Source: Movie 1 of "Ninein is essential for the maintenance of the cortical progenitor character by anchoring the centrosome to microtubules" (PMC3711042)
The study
The authors study apical progenitors of the embryonic rat neocortex, elongated cells whose nuclei move along the apical-basal axis during the cell cycle (interkinetic nuclear migration). They use siRNA to reduce ninein and test what this does to the progenitors.

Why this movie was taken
It appears to be the control, a cell given scrambled control siRNA and an RFP plasmid (wild-type rat, transfected at E16.5), for comparison with ninein siRNA cells in Movies 2 and 3. The file number and the arrowhead without arrows fit Movie 1, but nothing printed in the frames confirms it. Living neocortex slice in collagen gel, confocal z-stacks (3 µm steps) merged, one image every 30 min; the file repeats frames (about 11 distinct of 26). Single greyscale panel: RFP shows cell shape. The yellow arrowhead marks the nucleus of the followed cell. No clock or scale bar is visible; the grey bar is not explained.

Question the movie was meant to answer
Does the nucleus of the marked cell change position over time, and if so in what direction, how far and how fast?

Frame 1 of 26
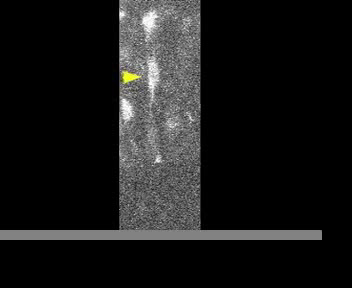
The marked cell appears to be an apical progenitor in interphase, with its nucleus held well away from the ventricle. RFP fills the cytoplasm, so the nucleus is inferred from the swollen, spindle-shaped cell body at the arrowhead. From it a process tapers down through the tissue, faint in places, toward a small bright swelling about two cell-body lengths away. This is probably the apical endfoot at the ventricular surface, since tissue signal drops away just beyond it; that would put apical at the bottom and basal at the top. A basal process cannot be separated from the labelled cell above.

In work on other embryonic cortex, these nuclei replicate DNA basally, descend in G2, divide at the ventricle and return basally in G1. The interphase centrosome sits in the endfoot and organizes microtubules along the apical process; dynein carries the nucleus along them toward the ventricle, with actomyosin also implicated. Ninein helps anchor microtubules at the centrosome, so its loss could weaken that track. This cell, probably the scrambled-siRNA control, should show the normal journey.

The slender, unrounded cell body argues against mitosis. One frame cannot distinguish S phase, G2 descent or G1 ascent, nor exclude a newborn neuron or basal progenitor still trailing an apical process.

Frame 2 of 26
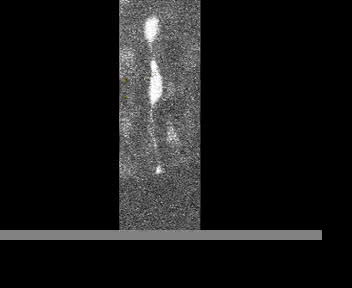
The progenitor's nucleus has not measurably travelled along its own apical-basal axis over this interval, probably one 30-min step. The cell body sits closer to the bottom of the view, but the presumed endfoot, a neighbouring cell and the tissue edge have shifted by about the same amount, so the slice drifted and the nucleus-to-endfoot distance is nearly unchanged. Displacement therefore has to be measured from the endfoot.

The cell keeps its apical attachment: its process now runs almost continuously from soma to endfoot. The soma looks fuller and tapers at both ends, still an interphase shape. Its brightening probably owes much to a focus shift, since another neighbour faded, so I would not read it as swelling or new RFP synthesis.

A fine strand now also leaves the basal end toward the cell above. It may be the basal process missing earlier, or that other cell's apical process. A pause fits S phase or slow G1/G2 movement; one step cannot separate these.

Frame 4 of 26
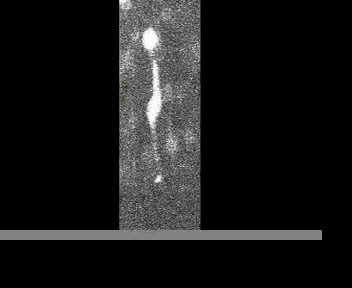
The progenitor's nucleus has probably begun moving apically. Measured from the presumed endfoot, the widest part of the soma is about 15% closer, or roughly a third of a cell-body length, over what is probably one 30-min step. The endfoot, the neighbour beside the apical process and the cell above all shifted together by less than half as much, so slice drift cannot explain it all.

The cell has also changed shape: its nuclear bulge sits low in the soma, and a thick RFP-filled process trails basally where the soma previously only tapered. This cytoplasm left behind an advancing nucleus makes it likely that at least the proximal part of the basal strand belongs to this cell.

The direction and the retained apical attachment favour G2 descent over G1 ascent. Dynein pulling along apical-process microtubules, or actomyosin squeezing from behind, could produce this shape; RFP shows neither. The soma remains tapered, so there is no sign of mitotic rounding, and one step does not establish sustained migration.

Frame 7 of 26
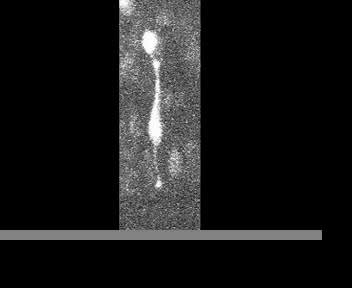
The progenitor's nucleus is still moving apically, so the descent is now sustained over successive intervals. The widest part of the soma is about a quarter closer to the presumed endfoot than before, roughly half a cell-body length in what is probably one 30-min step. The advance is therefore larger than in the step before. The endfoot and the cell above shifted only slightly. The faint neighbour beside the apical process moved down much further; it may be another migrating progenitor, so it no longer serves as a drift reference.

The soma has become a teardrop, blunt apically and drawn out basally, as its trailing process thins and lengthens. This fits a nucleus advancing through a cell anchored at its apical end, with cytoplasm left behind it. Persistent apical movement strengthens the case for G2 descent, probably dynein-driven along apical microtubules, although actomyosin pushing from behind would look similar.

A small swelling at the basal end of the trailing process might be displaced cytoplasm or overlap with the cell above. The soma is not yet rounded for mitosis.

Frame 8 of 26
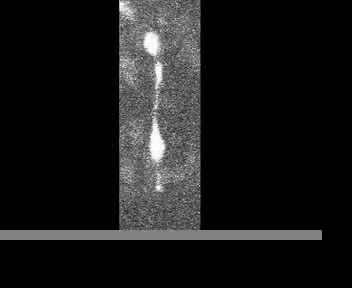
The progenitor's nucleus keeps descending toward the ventricle at a broadly similar pace. The widest part of the soma is again about a quarter closer to the presumed endfoot, just under half a cell-body length, over what is probably one 30-min step. The endfoot shifted far less and the cell above hardly moved, so this is migration within the cell. The apical process shortens as the nucleus fills its path, while its attachment persists.

Behind the nucleus, the trailing process has thinned almost to a break, and the basal swelling has lengthened into a distinct varicosity. Cytoplasm may be draining from the neck and pooling basally, but the swelling could also belong to the cell above, since the faint neck leaves its ownership uncertain. The thin neck does not establish severing.

Steady apical travel further supports G2 descent, without separating dynein pulling from actomyosin pushing. The soma is broader and still a teardrop, not yet rounded for mitosis.

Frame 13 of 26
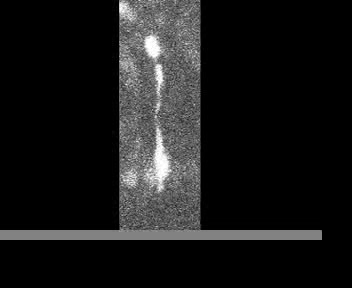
The progenitor's nucleus has almost reached the ventricle, and its descent has not slowed. The widest part of the soma has closed about half of its remaining distance to the presumed endfoot, roughly half a cell-body length. That at least matches the previous advance, again over what is probably one 30-min step, because the pictures repeated in between are a held image rather than elapsed time. The endfoot barely shifted, and the small drift of the cell above cannot account for the movement.

The apical process is now a short, thick stub, as expected when the nucleus runs out of path. The soma bulges to one side and still trails a long basal taper, so mitotic rounding has not begun. The basal varicosity shifted with the cell above rather than following the soma, so it is either anchored cytoplasm of this cell or part of its neighbour.

Near-complete apical travel at a steady pace strongly favours late G2. Hazy labelled neighbours now appear brighter near the surface, though focus could contribute; any crowding there has not visibly held this nucleus back.

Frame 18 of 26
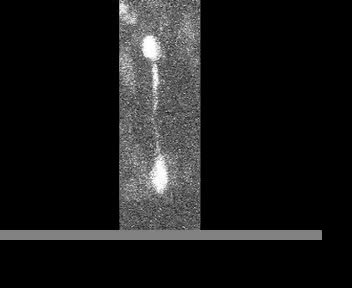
The progenitor's nucleus has completed, or nearly completed, its descent and now occupies the apical end of the cell. The soma's centre advanced only about a quarter of a cell-body length over what is probably one 30-min step, about half or less of the advance in the step before. The cell above shifted much less, so this is real movement, and it is the first clear slowing since the descent began. The apical stub has merged into the soma, so the nucleus has probably run out of process to travel through.

The thick basal taper has collapsed to a faint thread while the soma has become a compact spindle. Cytoplasm has probably drawn in behind the slowing nucleus, perhaps as a prelude to mitotic rounding, but the soma is still about twice as long as wide, so late G2 remains likeliest. The thread still points to the varicosity, consistent with a retained, very thin basal process, though ownership is unsettled.

The distinct hazy neighbour beside the soma has faded, while the glow right around the soma is unchanged. The end of the path explains the slowing more simply than crowding does, although RFP in one sparse cell set cannot exclude crowding by unlabelled nuclei.

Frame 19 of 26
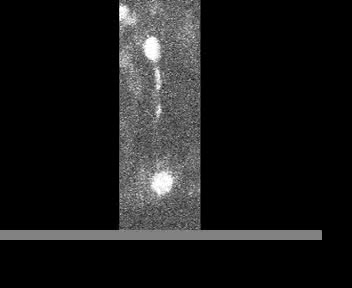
The progenitor has very probably entered mitosis at the ventricular surface. Its soma has changed from a spindle about twice as long as wide into a nearly round body, probably within one 30-min step. The basal end drew in by nearly half the soma's former length and the middle widened, while the apical edge moved only slightly, though a little more than the cell above. The centre's apical shift is therefore mostly shape change, and nuclear descent is essentially over. The estimated volume is similar, so rounding seems to redistribute existing cytoplasm rather than reflect growth.

In other cells, mitotic rounding comes from a stiffened actomyosin cortex and raised internal pressure, while centrosomes reorganize microtubules into a spindle. RFP shows neither spindle nor chromosomes, and no cleavage furrow is visible; early cell death is a less likely alternative.

The thread next to the soma has faded, leaving separate varicosities higher up. In human cortex, the fibre of dividing radial glia thins in M phase until only intermittent varicosities show (PMC5290330). If these belong to this cell, its basal process may likewise have thinned below detection rather than retracted.

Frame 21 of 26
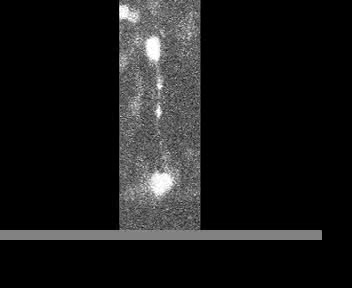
The progenitor stays at the ventricular surface, so apical travel has ended, but its soma is no longer a clean sphere. The centre has moved apically by only a few percent of the soma's width, while the basal side has become broad and flat and the apical side narrows to a point. This could be a cell passing through late mitosis, since in other work apical progenitors cleave from the basal side toward the apical surface. No furrow or paired daughters can be seen, however, and partial relaxation or a changed viewing depth could give the same outline.

A faint, beaded thread is again traceable from the soma to the cell above. Its return supports thinning below detection over retraction, and in other work dividing progenitors do keep a thin, varicose basal process. Yet the thread also joins the tapered lower end of the cell above, so it could be that cell's apical process. The upper varicosity has shortened while the lower stayed in place, perhaps as cytoplasm redistributes along the fibre.

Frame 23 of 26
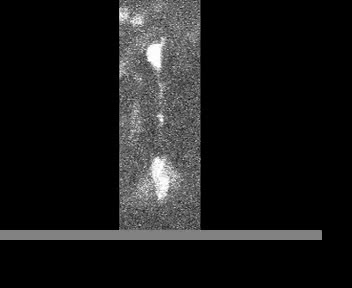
The progenitor has probably left mitosis. Its compact soma has become an obliquely staggered body nearly twice as long and somewhat narrower, within probably one 30-min step. The cell above and the lower varicosity both drifted apically, yet the soma's basal end advanced the opposite way by most of its former length, while its apical tip stayed near the ventricular surface. The extension is therefore real and directed basally.

The outline suggests two overlapping lobes, one basal and one apical, with less intense, uneven RFP. This could be two daughters sharing the cytoplasm after cleavage, which would support the late-mitosis reading of the previous note. A single cell relaxing from rounding and re-elongating would look similar, because no clear boundary separates the lobes. Basal elongation could begin G1 nuclear return, but RFP does not locate the nuclei.

The upper varicosity and the thread nearest the soma have faded, so continuity with a basal process remains unproven; focus may contribute.

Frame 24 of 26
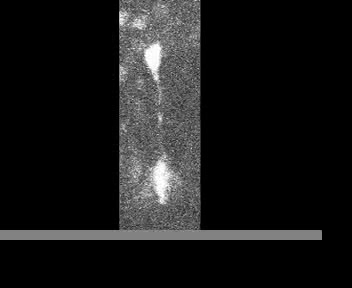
The progenitor, or its overlapping daughters, has settled into a single spindle at the ventricular side and has not moved further basally. The soma's centre and tip shifted slightly toward the ventricle, by about a twentieth and a tenth of its length. The cell above shifted by about as much as the soma's centre while the varicosity stayed still, so drift may explain some or all of this. Either way the soma's position is nearly unchanged, and the basal extension of the previous note has not yet become sustained G1 return.

The two staggered lobes have merged into one outline tapering at both ends, which weakens the paired-daughters reading. Sister cells stacked in depth could still look like this in a merged z-stack. The elongated shape fits a cell that has left mitosis and is re-establishing polarity, but RFP cannot show whether it divided.

The cell above now tapers smoothly into the upper thread, so that segment is more likely its apical process. The faint point at the marked soma's basal end may be this cell's own basal process, but the gap below the stationary varicosity leaves continuity unproven.

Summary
An apical progenitor keeps its endfoot at the ventricle while motors move its nucleus along the cell. Other work describes apical descent in G2, mitosis at the surface and basal return in G1. Times here count each of the 11 distinct pictures as one 30-min step; repeated frames are held pictures, and a skipped picture cannot be excluded.

The marked cell's nucleus, inferred from its RFP-filled soma, started about two cell-body lengths from the presumed endfoot and paused for the first step. It then descended from about 0.5 to 2.5 h (frames 2-13), trailing a basal taper while its apical process shortened, and slowed as it reached the ventricular surface at about 3 h (frame 18). The soma was round at about 3.5 h (frame 19), probably for mitosis, and still compact at about 4 h (frame 21). By about 4.5 h it had re-elongated, and it stayed near the surface to the last picture at about 5 h (frames 23-24). The descent fits dynein pulling on microtubules from the endfoot centrosome, as shown in rat progenitors (PMC4999518), or actomyosin pushing, but RFP shows neither. Division itself was not seen.

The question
Yes: the inferred nucleus moves apically, toward the ventricle. Its distance from the presumed endfoot falls by about one third by frame 7 and three quarters by frame 13. By frame 21, when the endfoot is hidden by the soma, it has fallen by roughly 85%, a net journey of nearly two cell-body lengths. The endfoot and the cell above stay almost equally far apart while both can be followed, so drift cannot explain it. Speed was steady at roughly 0.8-1 cell-body length per hour over frames 4-13 and first slowed on arrival (frame 18). The movie answers direction clearly, but distance and speed only partly: it has no scale bar, timing is approximate and the nucleus is unlabelled. A descent of about 2.5 h fits the roughly 1.5-3 h averages in embryonic mouse (PMC11659106). Frames 23-24 show basal elongation, not sustained return. In the two ninein-siRNA movies the authors report that the cell body stays near its starting position; this contrast fits a role for ninein, but one cell of each kind cannot establish it.

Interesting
First, the nucleus was close to the surface about an hour, and at it about half an hour, before the soma was seen round (frames 13-19). Arrival may therefore not itself trigger mitosis. In one ninein-siRNA movie the soma rounds while still short of where its apical process had been traced, which may also separate rounding from arrival, if it is mitosis rather than damage. My confidence is modest, because the delay spans only one or two pictures; a nuclear label plus a cell-cycle reporter, imaged every few minutes, would time it.

Second, varicosities persisted along the basal thread while the soma descended and rounded (frames 13-21). They could be cytoplasm in a retained basal process, since dividing human radial glia show a fibre thinned to intermittent varicosities (PMC5290330). My confidence is low, because the upper thread may be the neighbour's apical process. Sparse two-colour membrane labelling would settle ownership, and photoactivating cytoplasmic protein in a swelling would test exchange with the soma.

Third, the soma was compact in only two successive pictures, so for between about 0.5 and 1.5 h, followed by a briefly two-lobed, basally extended body (frame 23). This could be two overlapping daughters or one cell relaxing. I am unsure; histone and membrane reporters in unmerged stacks would show whether, and in what plane, it divided.

